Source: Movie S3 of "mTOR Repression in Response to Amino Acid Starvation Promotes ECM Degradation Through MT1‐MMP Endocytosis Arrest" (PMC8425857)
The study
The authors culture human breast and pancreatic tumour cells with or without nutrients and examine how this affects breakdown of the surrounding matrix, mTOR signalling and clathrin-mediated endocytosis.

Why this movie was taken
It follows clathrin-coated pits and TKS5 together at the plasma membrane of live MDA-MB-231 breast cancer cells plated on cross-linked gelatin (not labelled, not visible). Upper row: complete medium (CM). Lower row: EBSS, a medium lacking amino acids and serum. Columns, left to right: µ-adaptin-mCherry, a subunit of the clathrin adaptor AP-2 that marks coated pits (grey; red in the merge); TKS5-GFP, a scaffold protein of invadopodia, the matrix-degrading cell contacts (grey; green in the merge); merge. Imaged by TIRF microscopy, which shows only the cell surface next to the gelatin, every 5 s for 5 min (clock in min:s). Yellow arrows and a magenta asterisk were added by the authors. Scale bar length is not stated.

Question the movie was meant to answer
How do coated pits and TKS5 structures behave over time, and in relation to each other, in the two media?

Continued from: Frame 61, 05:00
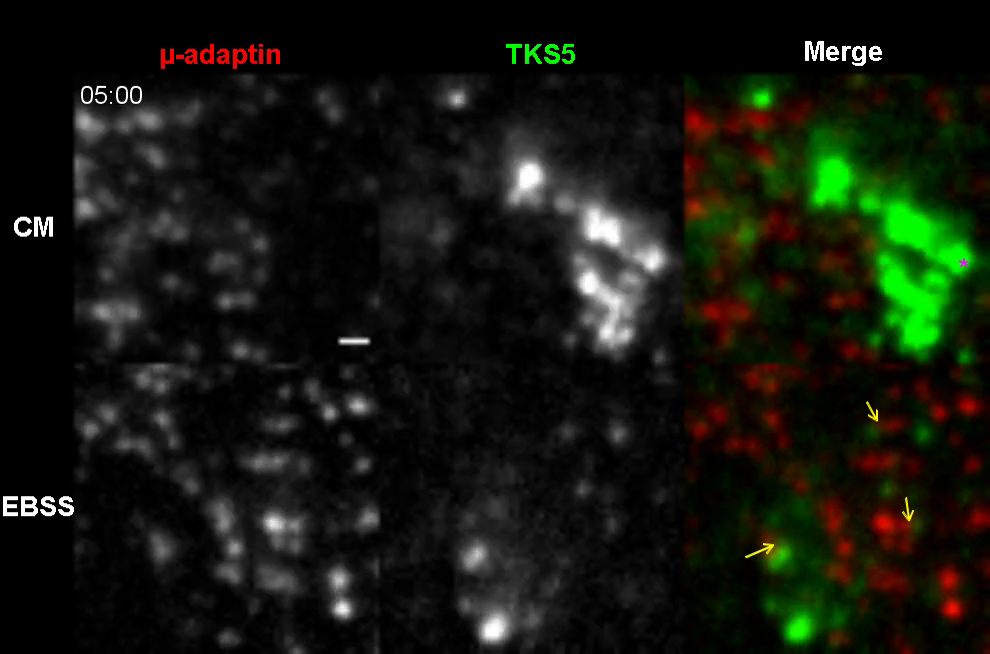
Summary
AP-2 starts coated pits, and TKS5 organises actin regulators and protease delivery at invadopodia. At the gelatin-facing surface, nutrients coincided with very different TKS5 behaviour.

In the fed cell, one marked TKS5 assembly stayed at its site and grew into a large domain with more than four times the TKS5 signal, probably an enlarging invadopodium. Inside, it was restless: a side chain came and went within 30 s, an offshoot formed by 01:10, a second cluster arose from 01:25, and the domain linked up (02:25), consolidated (03:05), fragmented (03:35), rejoined (04:15) and was still rearranging at 05:00. TKS5 probably exchanges among actin- or phosphoinositide-rich patches (half-time about 6 s in melanoma invadopodia, PMC10006204), though membrane moving closer to the gelatin could contribute. AP-2 drained from this territory early and never refilled it. Elsewhere it dimmed and scattered, but the number of sites hardly changed.

In the starved cell, the largest TKS5 body and the left spot held position for 5 min, while smaller spots weakened, partly perhaps by bleaching. Many AP-2 sites also persisted. A pair slid towards the left TKS5 spot over the first two minutes, and its upper site then stayed against that spot.

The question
Partly answered. In the fed cell, large TKS5 assemblies form in place, remodel internally within seconds to tens of seconds, and meet AP-2 only briefly: about 20 s beside the marked assembly (00:05-00:25), tens of seconds at the arrows. In the starved cell, both patterns are steadier. Compared with itself a minute later, the TKS5 picture correlates at 0.84 (fed 0.41) and AP-2 at 0.78 (fed 0.49), and anchored TKS5 keeps AP-2 beside it for minutes, clearest at the left spot from 01:10 to 05:00. The largest starved TKS5 body, however, has no obvious AP-2.

Nutrient deprivation thus goes with longer AP-2 contact here. Yet shifting the AP-2 map sideways gives about as many close contacts, and nearly as many lasting a minute, so across the field chance proximity of two long-lived patterns may suffice. With one region per medium, the movie cannot show binding, causation, pit internalisation or matrix degradation.

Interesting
First, AP-2 leaves the fed cell's TKS5 territory before TKS5 fills it. Relative to the opposite half of the field, AP-2 there falls from about 0.8 to 0.2 by 01:15, whereas most TKS5 growth comes after 01:30. Dense TKS5 therefore cannot have caused the loss; early actin assembly, membrane shape or local lifting might. Sure of the order, unsure of the cause. Test: quantify AP-2 arrival inside and outside the domain, with actin and membrane markers and acute Arp2/3 inhibition.

Second, several starved AP-2 sites far from bright TKS5, such as the pair near the lower right edge, persist from 01:10 to 05:00. Starvation might stabilise coats generally, making the TKS5 contact secondary; resident plaques are an alternative. Moderately sure. Test: measure AP-2 lifetimes with clathrin and dynamin markers, with and without TKS5 depletion, and compare contacts with shifted controls.

Third, one small fed-cell TKS5 spot near the upper edge stays in place throughout without lasting AP-2, so anchoring does not require starvation. It might be a separate adhesion or invadopodium precursor. Sure of its persistence, unsure of its identity. Test: image cortactin, MT1-MMP and fluorescent gelatin, and bleach the spot to measure TKS5 exchange.

